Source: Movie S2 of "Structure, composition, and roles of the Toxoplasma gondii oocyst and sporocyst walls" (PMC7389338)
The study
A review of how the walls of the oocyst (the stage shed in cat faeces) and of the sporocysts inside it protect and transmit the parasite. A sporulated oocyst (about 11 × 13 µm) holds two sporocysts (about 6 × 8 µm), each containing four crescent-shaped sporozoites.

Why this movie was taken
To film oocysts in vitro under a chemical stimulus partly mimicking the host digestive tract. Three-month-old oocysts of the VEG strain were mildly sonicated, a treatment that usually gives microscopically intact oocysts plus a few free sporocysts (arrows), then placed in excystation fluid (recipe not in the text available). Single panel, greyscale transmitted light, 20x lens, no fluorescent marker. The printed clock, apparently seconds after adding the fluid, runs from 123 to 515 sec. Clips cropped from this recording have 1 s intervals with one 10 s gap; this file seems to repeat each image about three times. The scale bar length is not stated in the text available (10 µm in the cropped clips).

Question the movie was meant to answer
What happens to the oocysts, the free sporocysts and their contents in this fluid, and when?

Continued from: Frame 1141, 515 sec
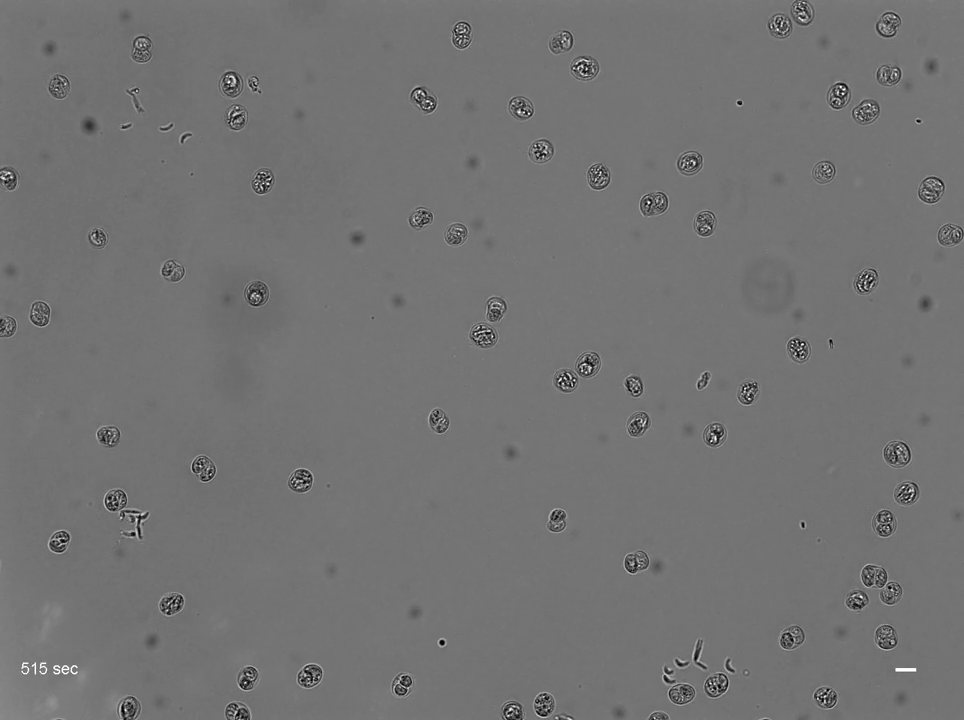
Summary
A sporulated oocyst protects sporozoites behind two walls, and in this fluid the inner one fails while the outer one holds. All three arrowed free sporocysts opened: the upper at 181 sec, the lower right at 308-313 sec and the middle at 481 sec. Each stayed closed for minutes and then came apart within about one to five seconds, as expected if plate sutures fail abruptly. Movement came first: the lower right sporocyst's contents rearranged from the first frames, inside a fixed outline. Crescents of 6-8 µm, four in the first two groups and probably the sporozoites, then separated slowly from straight rods that are probably rolled wall plates. They pivoted, sometimes standing on end, without clear gliding.

Sporocysts also opened inside oocysts. The first did so at about 280 sec; several more followed around 294-317 sec, and others until the end, giving at least ten of roughly sixty oocysts. Their paired sporocysts vanished and the contents kept churning inside unbroken walls, while most other oocysts stayed still. New oocysts appeared only by drifting or sinking into view.

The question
Free sporocysts open in this fluid and release their contents, at very different times: compare 180 with 184 sec, 307 with 313 sec, and 480 with 481 sec. Enclosed sporocysts open too: compare 276 with 284 sec in the large oocyst touching a bell-shaped neighbour, 284 with 320 sec in one beside the first opened group, and 405 with 420 sec in another. No outer wall visibly ruptures by 515 sec, so these sporozoites are still trapped. A companion movie from the same paper begins at 525 sec with sporozoites leaving an oocyst through a gap in its wall, so holding here does not mean holding for good. A ten-second gap at 294-304 sec hides the exact moment of several openings. Without a fluid-free control or the recipe, the movie cannot show which ingredient acts, or exclude sonication damage.

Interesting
1. Enclosed sporocysts open while the oocyst wall looks whole, so the trigger crosses it. Fairly sure of the opening, unsure of the route: some walls may be permeable, or sonication may have left cracks too small to see, which could explain why only a minority respond. In other work bile salts at 37 °C open sporocysts, while digestive agents do not significantly affect the oocyst wall (PMC7248298). Test: compare sonicated with untouched oocysts, using fluorescent tracers of graded size.

2. Sporozoites seem to move before their wall opens, by at least three minutes in the lower right sporocyst, yet the wall then fails in seconds. Pushing may add to chemical weakening. The movement is fairly firm; its role is a guess. Test: time many sporocysts with live, killed and actin-inhibited parasites.

3. Freed sporozoites barely travel. One crescent of the first group moved about 30 µm in four minutes, partly with the flow, and another stayed within about half a micrometre from 416 sec. Tachyzoites in a gel average about 0.6 µm per second (PMC3906025). Wall opening and migration may need different triggers or a stickier surface; a poor substrate or dying cells are alternatives. Test: film labelled, viability-stained sporozoites on host cells and on coated glass.

